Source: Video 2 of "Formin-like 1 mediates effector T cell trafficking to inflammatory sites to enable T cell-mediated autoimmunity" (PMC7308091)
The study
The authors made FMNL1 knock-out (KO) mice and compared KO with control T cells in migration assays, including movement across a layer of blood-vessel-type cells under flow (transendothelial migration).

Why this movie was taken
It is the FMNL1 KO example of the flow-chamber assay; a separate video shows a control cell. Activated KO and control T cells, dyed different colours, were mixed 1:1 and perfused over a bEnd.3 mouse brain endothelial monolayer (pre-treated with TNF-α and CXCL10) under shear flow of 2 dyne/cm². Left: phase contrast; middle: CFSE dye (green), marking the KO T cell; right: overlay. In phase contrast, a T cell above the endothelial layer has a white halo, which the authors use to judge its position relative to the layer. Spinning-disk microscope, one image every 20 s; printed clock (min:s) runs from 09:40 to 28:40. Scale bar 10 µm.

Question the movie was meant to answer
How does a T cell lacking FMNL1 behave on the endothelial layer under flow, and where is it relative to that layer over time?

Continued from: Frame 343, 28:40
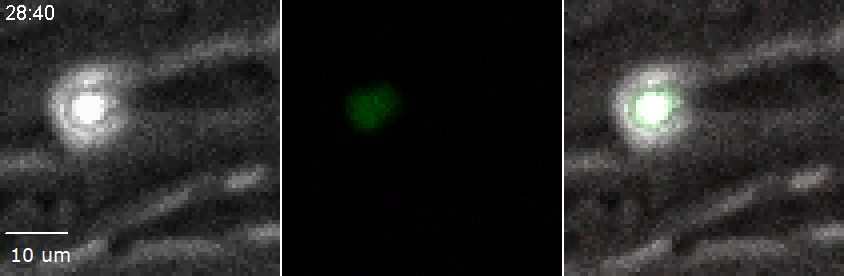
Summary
An activated T cell leaves a blood vessel by gripping the endothelium through integrins, crawling, probing with actin-rich protrusions, then squeezing its body and stiff nucleus through a narrow gap. The FMNL1 KO cell performed the early steps. It crawled under flow at about 13–15 µm/min by 10:40, slowed by 12:00, and from 12:20 its body stayed within about 11 µm of where it then was. There it sent out and withdrew seven CFSE-filled extensions. Five were probably probes beneath the endothelium, with parts that were dim and halo-free: 12:20–13:20, 14:20–15:00, 15:40–17:00, 17:40–19:00 and 20:40–22:40. Two shorter ones, at 20:00–20:20 and 24:40–26:00, were flanked by halo and may have stayed largely on top. The longest reached at least 16 µm at 22:00 through a narrow neck. After 26:40 the cell shuffled on top, with a slight new front at 28:20–28:40. Actin assembly probably drove the probes and myosin contraction their withdrawal; neither was labelled.

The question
The movie answers this partly. For this cell's bulk, position is clear: it remained above the endothelium, with a bright body and halo at 17:40, 22:00 and 28:40, and never visibly crossed. It came nearest to losing its phase brightness at 14:20–14:40, but recovered. The cell adhered, crawled, repolarized and probed repeatedly. That its probes went beneath the layer is only probable, because a thin lamella on top would also lack a halo; the best cases are 12:40–13:00, 18:20–19:00 and 21:40–22:20. The control cell in the companion movie supports this reading: it also put out and drew in a halo-free lobe, but from 05:00 to 05:40 its whole body lost its bright core and became dim and phase-dark as it passed under the layer. The pattern fits a defect in completing passage rather than starting it. In other confined settings, FMNL1 sits at the rear of T cells and helps deform the nucleus [PMC11486666], but here the nucleus is unlabelled. One KO and one control cell cannot show that FMNL1 loss causes the failure, or exclude unsuitable sites or later crossing.

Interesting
1. New fronts appear before or as old ones collapse (15:40, 17:00, 20:40). Fronts may compete for actin or polarity signals, each losing before the body commits. The timing is fairly sure, competition a guess. Test: image F-actin and active Rac in KO and control cells, and stabilize one front with optogenetic Rac.

2. About a third of the CFSE moves into the largest probes and returns to the body as they empty (clearest at 22:20–23:00), so cytoplasm may pass the neck while the nucleus stays. I am fairly sure of the transfer, unsure about the nucleus. The phase-bright core is a poorer guide: it also shrank without a probe at 11:40–12:00, and stayed large during the third. Test: label the nucleus and endothelial membrane, measure volumes in 3D, and soften the nucleus by lowering lamin A/C.

3. Fast crawling gives way to repeated probing in one small area. The endothelium there may be locally attractive yet hard to pass, or the cell may lose the ability to crawl on. The switch is clear, its cause is not. Test: map ICAM-1, CXCL10 and junctions at such sites, and see whether control cells cross there.

